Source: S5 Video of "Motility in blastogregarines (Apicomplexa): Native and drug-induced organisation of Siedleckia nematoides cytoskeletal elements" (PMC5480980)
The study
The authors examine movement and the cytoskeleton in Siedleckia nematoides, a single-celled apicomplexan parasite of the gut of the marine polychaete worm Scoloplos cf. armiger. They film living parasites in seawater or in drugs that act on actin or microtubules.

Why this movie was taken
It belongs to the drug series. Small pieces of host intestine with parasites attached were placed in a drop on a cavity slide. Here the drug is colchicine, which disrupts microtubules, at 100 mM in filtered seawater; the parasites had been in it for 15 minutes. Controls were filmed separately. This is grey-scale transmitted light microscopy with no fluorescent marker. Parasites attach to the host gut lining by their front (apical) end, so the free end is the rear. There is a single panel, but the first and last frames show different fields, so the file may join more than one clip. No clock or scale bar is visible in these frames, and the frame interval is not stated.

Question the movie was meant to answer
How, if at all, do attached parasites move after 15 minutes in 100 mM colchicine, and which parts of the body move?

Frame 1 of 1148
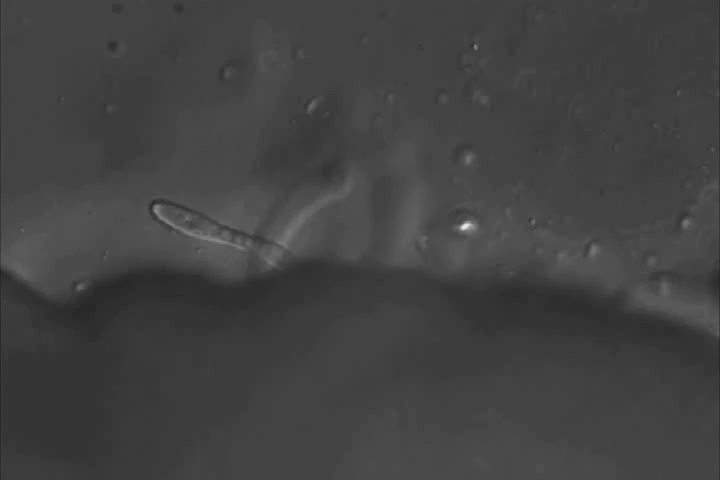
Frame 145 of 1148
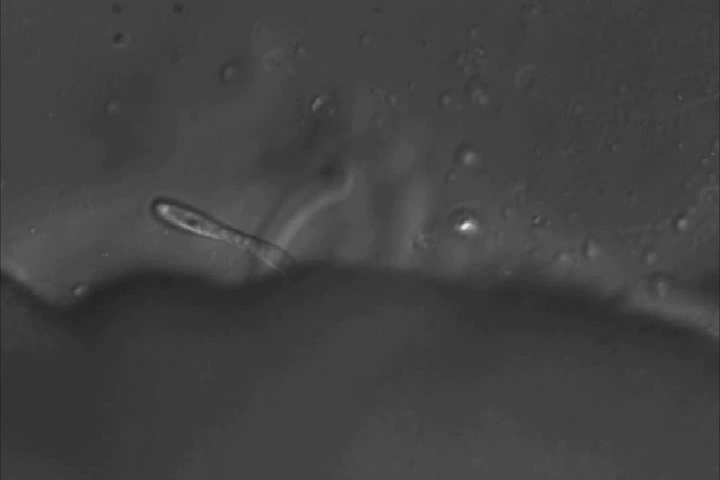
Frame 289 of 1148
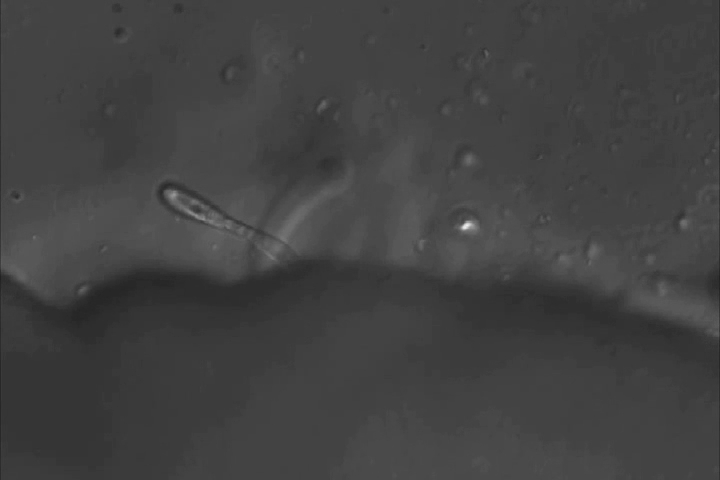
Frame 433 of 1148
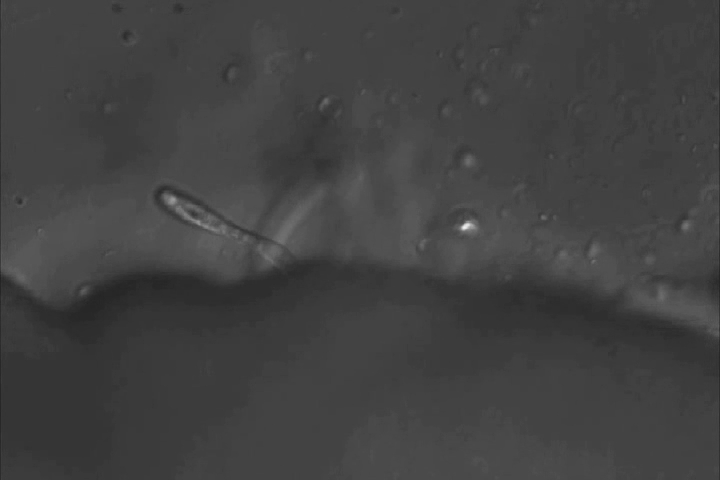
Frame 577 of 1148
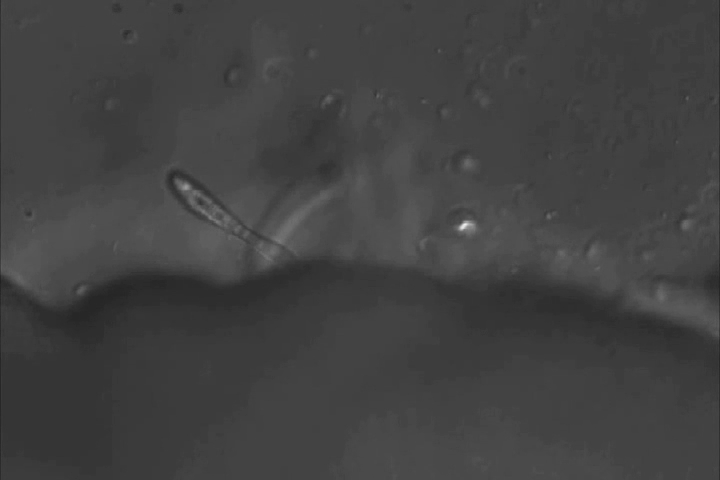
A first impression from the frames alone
Bending under colchicine is confined to a front hinge, works in both directions, and leaves the rear half stiff. The frames show the thick rear carried as a nearly straight piece while the angle changes in the front half. The body arches toward the host when low (about 217-230, 404, 623) and is slightly bent the other way when raised (577-590). Cell length looks nearly constant, and no bend travels to the rear. According to the notes, control cells loop along the whole body. Inference: the front and rear may differ in drug sensitivity, stiffness or force production. One possibility is that the drug removed or uncoupled the rear bending machinery and left a resistant motor, or resistant microtubules, near the apical end. A simpler alternative is mechanical: the front is thinner and therefore bends more easily. Bending both ways fits alternating one-sided shortening better than one contraction followed by recoil.

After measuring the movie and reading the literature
Drugged gut parasite bends mainly near its front
In the one cell that could be measured, a gut parasite in a microtubule-breaking drug swung a nearly straight rear half on a weakly bending front and a pivoting base, as the authors already describe in words.

What could not be tested comes first. The cause needs the same cell before drug and after washout, and microtubule counts in front and rear; the files have neither. I could not trace a control cell, because its loops overlap and leave focus. The one replicate, the cell in the second clip, shows no established front-rear difference (turn SD 2.2 against 1.5 degrees; one set of bands gives 3.0 against 3.0).

Siedleckia nematoides is fixed to the gut lining by its front and normally sends bending waves towards its free rear; S1 controls loop widely. After 15 minutes in 100 mM colchicine, the focused parasite only swings. In 323 frames its rear segment sweeps about 21 degrees, and the part next to the attachment rotates by 15, so pivoting at the base accounts for much of it. The front half bends more than the rear half, SD 8.2 against 4.0 degrees. The outlines agree with each other only in front. That agreement depends on the window chosen, and a few degrees of bending near the tip remain possible. No discrete hinge is resolved and no consistent wave travels rearward. Debris and a neighbour do not follow the swing.

Both outlines arch towards the host in 90 of 323 frames and the other way in 31; in 202 they disagree in sign. The named reversal at 577-591 appears on one outline only. Bending in both directions is thus weakly supported, and tilt or roll could contribute.

Other movies were judged by eye. With oryzalin, another microtubule drug, 1 of 2 cells in S3 curves only its thin end while the other still coils, and the attached S4 cell often, not always, keeps its far half straight. A jasplakinolide cell curls.

The reading I favour is that microtubule loss disables the rear first and spares the front, where waves begin and microtubule layers are most numerous. It is inferred. A thin front on a rear that is stiff even in untreated cells is a serious rival.

The source paper already says this: rigidity appears first in the posterior half while the anterior-most region bends, Table 3 lists it for colchicine and oryzalin only, and the Discussion links persistent apical movement to the many microtubule layers there. Only one-cell measurements are added, so interest is low.

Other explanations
1. Mechanical or pre-existing gradient: thin front, thick and normally stiffer rear; drug only lowers drive (about 28%). For: control last third is rigid and waves start proximally; cell widens rearward. Against: rigidity in the posterior half is reported for microtubule drugs, not actin drugs. Untested: no equal-sized control traced.
2. Younger cell with naturally pendular movement (about 10%). For: young trophozoites move this way. Against: cell 1 is elongated; stage unknown without a scale bar.
3. Passive motion by flow, gut or cilia (about 2%). Against: neighbour and debris do not follow the swing.
4. Tilt or roll in depth: could produce some or all of the reverse bend, not the whole swing. For: outlines disagree in sign in 202 of 323 frames, length falls with elevation. Against: both outlines reverse together in 31 frames.

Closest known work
PMC5480980, the source paper (opened), is nearest: same drug and organism, same posterior rigidity and anterior bending, same suggested link to anterior microtubule layers. Left as new: only measurements in one cell (base rotation, turn values, 31-frame reverse bend). It cites (ref 41, not opened) colchicine stopping Selenidium fallax in 19-360 min. PMC5669490 (opened): untreated Selenidium bending, twisting and pendular movement; passages read mention no drug or front-rear comparison. PMC11500723: seen in search only, not opened.

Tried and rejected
Single-outline curvature was rejected because shading differs with angle. Rear curvature in the kymograph is probably largely width and shading, since the outlines do not agree there, but a small far-rear signal remains. Passive flow or drift was rejected. A rearward wave from the +18-frame base lag was rejected because the lag reversed. Cell 2 was tested as a replicate and did not resolve the pattern. Control midlines were not traced: the loops leave focus and overlap, so there is no positive control of the tracing on a large rear bend.

